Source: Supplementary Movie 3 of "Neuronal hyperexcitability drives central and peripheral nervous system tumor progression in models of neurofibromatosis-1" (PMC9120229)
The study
The authors culture central and peripheral neurons from mice carrying different Nf1 mutations, record their electrical and calcium activity, measure the factors they secrete, and relate these to tumour growth.

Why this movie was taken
It is the representative recording for one of three genotypes of retinal ganglion cell (RGC) cultures: wild type, Nf1+/neo and Nf1+/1809. This one is Nf1+/1809, heterozygous for the patient missense mutation Arg1809Cys; no drug treatment is mentioned. Primary RGCs from postnatal day 4-10 mice were grown for 10 days and loaded with the calcium dye Fluo-8 (grey; brighter when calcium rises). Single panel, wide-field imaging with a x10 dry objective. The methods give 15 Hz acquisition, a 1 x 1 mm field and LED light during recording; the paper's traces cover 3 min. The file has 300 frames of 300 x 300 pixels with no printed clock or scale bar, so its real frame interval, duration and scale are uncertain.

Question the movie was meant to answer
Does the calcium signal of individual cells in an Nf1+/1809 RGC culture change over time and, if so, in which cells and how often?

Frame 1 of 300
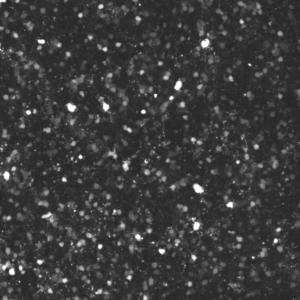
This is a dense culture of dissociated retinal ganglion cells, the neurons whose axons form the optic nerve, grown for 10 days and carrying one Nf1 allele with the Arg1809Cys missense change. In neurons generally, an action potential opens voltage-gated calcium channels, calcium enters the soma within milliseconds, and pumps, exchangers and buffers clear it over hundreds of milliseconds to seconds. Fluo-8 reports that load, so spiking appears as a fast rise and slower decay. Neurofibromin restrains Ras and, in other work, also influences ion channels that set resting excitability, so an Nf1 mutation could change how often cells fire unprompted. With no drug mentioned, the recording should probe spontaneous activity.

At this moment hundreds of rounded somata hold very different Fluo-8 levels: most are dim, and a scattered few are saturated. Some bear short processes, and fine beaded threads and puncta between them are probably neurites or debris. The bright cells are not clustered, so nothing suggests a local wave.

One frame cannot say who is active. A bright soma may be mid-transient, but equally may have high resting calcium, heavy dye loading, or be dying and unable to clear calcium. Only its change over time will separate these.

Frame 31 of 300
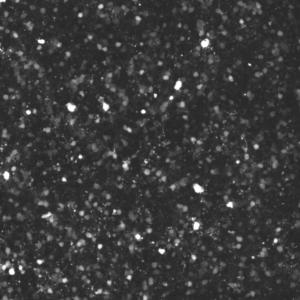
Two cells already fire on their own in this interval, probably in bursts that open voltage-gated calcium channels. A small soma just below and between two saturated cells starts raised, clears its calcium by about frame 10, then rises again by half within a few frames of frame 20. A soma far to the lower right, among dim neighbours, lights up at almost the same time. Both are still bright at frame 31. No rise spreads to the cells around them.

Scattered other somata, including one with branched processes and one soma of an elongated pair, lose roughly 15 to 25% of their Fluo-8 signal, mostly before frame 20, while a typical soma loses about 3%. A soma at the far left falls by about 40%. Bleaching should affect all cells alike, so this selective, flattening decay is probably calcium clearance after activity that preceded the recording.

The brightest somata stay bright throughout, so they more probably have sustained high calcium, heavy dye loading or failing calcium control, although saturation could hide changes. The interval is about 2 s at the stated 15 Hz but longer if the file was subsampled.

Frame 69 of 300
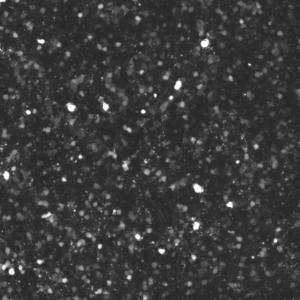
About fourteen scattered cells now produce a shared, spontaneous burst, probably trains of action potentials that open voltage-gated calcium channels. A soma with branched processes, one soma of the elongated pair and other small, well separated somata all start to rise within about three frames, near frames 35 to 38. They stay high for some 15 to 20 frames, as sustained firing would keep them, then switch off together from about frame 52 and fade nearly to their starting level by frame 69. Several dip briefly near frame 46, so the burst may contain more than one volley. Most neighbours stay flat, which argues against lamp flicker or a focus shift.

Shared synaptic drive through neurites could recruit them with small delays; no travelling front is visible, and gap junctions or a diffusible signal remain possible. The touching partner in the elongated pair does not respond, so contact alone does not decide who fires.

Other cells keep their own timing. The far-left soma rises about seven frames later and stays up longer, and the two earlier soloists run down independently. Several somata toward the lower right show a smaller, rounder rise peaking near frame 62, after the burst has ended; its cause is unknown.

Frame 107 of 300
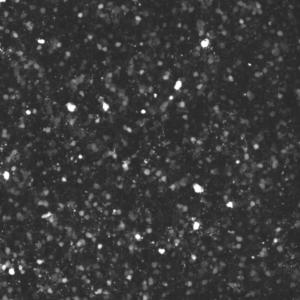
The cells of the shared episode rest, while at least four other neurons fire separately. The branched cell and the active soma of the elongated pair show no second transient and stay close to the level they had reached by frame 69, so calcium clearance was largely complete and their firing is intermittent.

The soma far to the lower right rises at about frame 78, holds for some 25 frames and is falling by 107. A soma at the lower margin jumps near frame 90, peaks by 92 and is almost back to baseline by 107. Another small soma near the lower margin rises within about two frames of frame 98 and then decays. The soma just below and between two saturated cells, active earlier too, rises again from about frame 99 and is still raised at 107. The two quick jumps with smooth decay fit short bursts, while the longer plateaus suggest prolonged firing; calcium release from internal stores could look similar.

None of these rises recruits its neighbours, so single-cell firing and shared episodes coexist, probably reflecting intrinsic excitability in some cells and common drive in others. The saturated somata remain unchanged, though clipping could hide fluctuations.

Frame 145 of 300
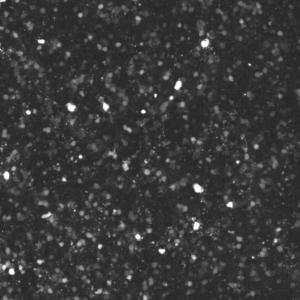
The culture fires a second shared episode with the same group of cells as the first. The branched cell, one soma of the elongated pair and the scattered small somata, flat through frame 120, rise within about two frames near frames 123 to 125. They stay high for about 12 frames, less than in the first burst, then switch off together by about frame 140 and are nearly at baseline by 145.

This recurrence makes chance overlap unlikely. Recurrent synaptic drive through neurites is a plausible cause, although gap junctions or a diffusible signal could also recruit these cells. The order is similar to before: a soma just below the branched cell and one toward the lower left start first, and the neighbour to the right of the central soma starts last, one to two frames later, with no visible wave. The far-left soma rises about seven frames before the group, having lagged it last time, so it seems to keep its own schedule.

The soma just below and between two saturated cells is still raised at frame 120, returns to rest only by about 140, then starts again just as the interval ends, as does the one far to the lower right. Most cells stay silent. The episodes begin about 88 frames apart, but two events cannot establish a rhythm.

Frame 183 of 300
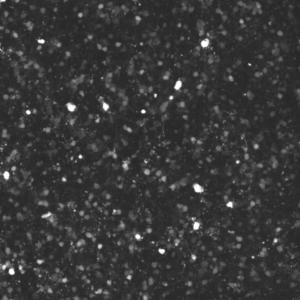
The shared group rests while other cells fire on their own. The branched cell and the active soma of the elongated pair dim slightly further, mostly by about frame 158, then hold nearly steady through frame 183. This slow tail fits pumps and exchangers removing the last of the calcium load, although slight bleaching adds to it.

The soma just below and between two saturated cells peaks near frame 149, clears, and rises again at about 180. The one far to the lower right stays up after its rise at about 144 and then clears. A small soma well above the elongated pair, dark until now, fires its first transient at about frame 163 and is back at baseline by 183. None of these recruits a neighbour, so they probably fire from intrinsic excitability or from inputs not seen here.

The shared group therefore alternates brief bursts with longer rest. Probable causes include calcium-activated potassium currents that hold the membrane below threshold, or synapses depleted by the preceding burst. Too little excitatory drive would look the same, and Fluo-8 may miss isolated spikes. The saturated somata still show no visible change.

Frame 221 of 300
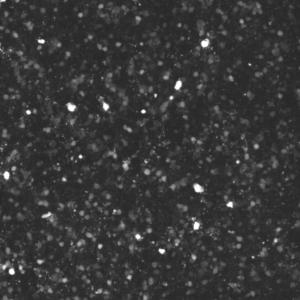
The culture fires a third shared episode, again recruiting the branched cell, one soma of the elongated pair and the same scattered somata. All begin to rise within about two frames near 188 to 190, stay high for about 15 frames with a shared dip near frame 200, then switch off from about 203 and approach baseline only by about 213. The cells below and to the lower left of the branched cell again start about a frame before it and the pair, and the small soma well above the pair, which had fired alone, now rises with the group but stops sooner.

Repeated recruitment of one subset strengthens the case for shared drive, probably recurrent synapses, with some cells crossing threshold earlier. In the elongated pair the touching partner again stays flat, so contact or a signal diffusing locally does not by itself determine who responds.

This episode starts about 65 frames after the second, compared with 88 between the first two. The longer pause followed the longer burst, as synaptic depletion or a slow potassium current would predict, but two gaps cannot show it. The soma between two saturated cells and the far-left soma fire at about 195, later than the group, and the one far to the lower right rises at about 209. Most cells, including the saturated ones, show no clear transient.

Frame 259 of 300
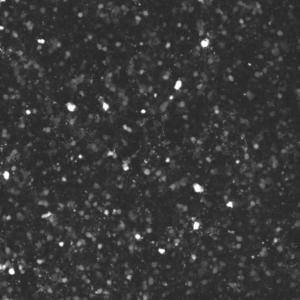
After a long rest, the culture fires a fourth shared episode. The shared group is quiet through frame 253; from about 257 the branched cell, the central soma, the lower-left soma and others far apart in the dish rise together. By frame 259 most are bright, while the neighbour to the right of the central soma is only starting. Their decay has not yet been seen.

The rest was not silent elsewhere. The soma between two saturated cells fires again at about frame 237, and the far-left soma rises at about 251, before the group. The small soma well above the elongated pair fires alone at about 230 and then again with the group, so it can burst with or without the shared drive.

The group starts within about three frames, at most about 2 s even if the file spans 3 min. Diffusion from a single source across hundreds of micrometres should take far longer, so this weakens the diffusible-signal idea and favours fast drive through neurites, by chemical or electrical synapses. The soma just below the branched cell and the lower-left one, roughly 300 micrometres apart if the field is 1 mm, again lead the branched cell by about a frame.

This gap is about 69 frames, close to the previous one, but three intervals cannot settle a rhythm. Most cells remain silent, and the saturated somata remain uninformative.

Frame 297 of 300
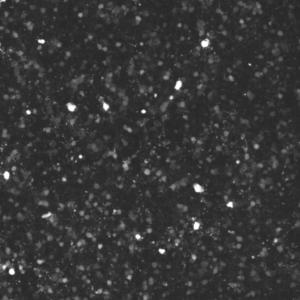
The fourth shared episode finishes and its cells return to rest. The central soma is already bright at frame 259, but its neighbour to the right and the active soma of the elongated pair climb on until about 265. That neighbour has started last in all four episodes, by one to three frames, which suggests a stable difference in synaptic delay or excitability, though slower calcium build-up could produce it too.

From about frame 268 Fluo-8 falls in every member together and is near baseline by 282 to 290, consistent with firing ending and pumps and exchangers clearing calcium. A small soma below the branched cell has lost about two thirds of its rise by frame 272, while the branched cell still holds about half. The same soma also cleared faster after the earlier episodes, so calcium load, buffering or burst length probably differs stably between cells.

The soma far to the lower right rises at about frame 275, its fifth transient, with successive onsets about 58, 66, 65 and 66 frames apart. Such regularity in a cell that does not rise with the group could reflect intrinsic pacemaking, although its last three onsets all came shortly after a shared burst ended, so inhibition followed by release is also possible. The soma between two saturated cells also fires again. No fifth shared episode follows by frame 297, too soon to expect one.

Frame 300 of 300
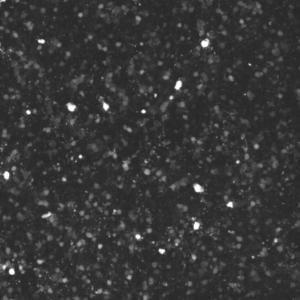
The shared group ends the recording at rest: the branched cell, the elongated pair and the central somata hold their post-episode level. The soma far to the lower right is still clearing calcium from its own burst, and the one between two saturated cells remains raised. At the last two gaps of about 65 to 69 frames, a fifth shared episode would fall after the recording ends.

So calcium changes over time in this Nf1+/1809 culture, but visibly only in a scattered minority: about fourteen somata that rose together four times, most likely through shared drive, and a handful that fired on their own schedules. The real rate is unknown: those gaps last 4 to 5 s if the file keeps 15 Hz, but about 40 s if 300 frames span 3 min. The flat cells may be quiet neurons, unhealthy cells or non-neuronal cells, and the saturated ones cannot be scored.

In the paper's companion Nf1+/neo recordings, shared transients present before tetrodotoxin are absent after it, so sodium-channel spikes probably drive these too. The representative wild-type clip shows far fewer large transients and the Nf1+/neo clip shows many, but single clips cannot establish what Arg1809Cys does.

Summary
These cultured retinal ganglion cells generate spontaneous activity in two forms. About fourteen separated somata fire together four times. They begin within about three frames of each other near frames 35–38, 123–125, 188–190 and 257–259, stay high for roughly 12 to 18 frames, switch off together and return close to baseline. Probably, bursts of action potentials keep voltage-gated calcium channels open, and pumps, exchangers and buffers then clear the load. Dimming of the same kind of cells before frame 20, much stronger than in other somata, suggests an earlier burst before recording.

A handful of other cells fire on their own schedules between these episodes, some once and some repeatedly. The shared group probably receives common drive, then rests while excitability or synapses recover. No travelling wave was visible. Most cells stayed flat, and the saturated ones could not be scored. Shared episodes began 88, 65 and 69 frames apart: roughly 4–6 s at 15 Hz, or 40–55 s if the file spans 3 min.

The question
Yes, calcium changes over time in individual Nf1+/1809 cells, but visibly only in some. The movie answers this partly. The branched cell, one soma of the elongated pair (its partner stays flat) and about a dozen scattered somata each fired four times. A soma far to the lower right fired five times (near frames 20, 78, 144, 209 and 275), the one between two saturated cells at least six times, and the far-left soma four times. A small soma above the pair fired four times, twice with the group, all after frame 160; two others fired once, near frames 90 and 98. Frames 107, 183, 221 and 300 show the shared group at rest. Frequency is clear only per file because the frame interval is uncertain. Fluo-8 may miss single spikes, and no genotype effect can be judged from one clip.

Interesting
1. Distant cells rise together. Ganglion cells are output neurons that make few conventional synapses on each other in the retina, so the drive might come from synapses formed in culture, gap junctions or contaminating amacrine cells. I am sure of the synchrony, unsure of its cause. In the companion Nf1+/neo movies shared transients are absent after tetrodotoxin, so spikes are probably needed. Apply tetrodotoxin here, then glutamate, nicotinic and gap-junction blockers separately, and stain the recorded cells for RBPMS and amacrine markers.

2. Recruitment order repeats. A soma just below the branched cell and one toward the lower left are among the first to start in all four episodes, and the neighbour to the right of the central soma starts last each time, one to three frames behind. This could mean more excitable trigger cells, synaptic delay or faster calcium loading. Confidence in the order is moderate, in its cause low. Image faster, then stimulate or silence candidates.

3. Some cells ignore the group. The lower-right soma fires at nearly regular intervals of about 65 frames, and several somata near it show small, rounded rises of some 10–20% soon after each shared burst ends. Intrinsic pacemaking or release from inhibition could explain them. Confidence is low. Block GABA and glycine receptors and see whether their timing shifts.

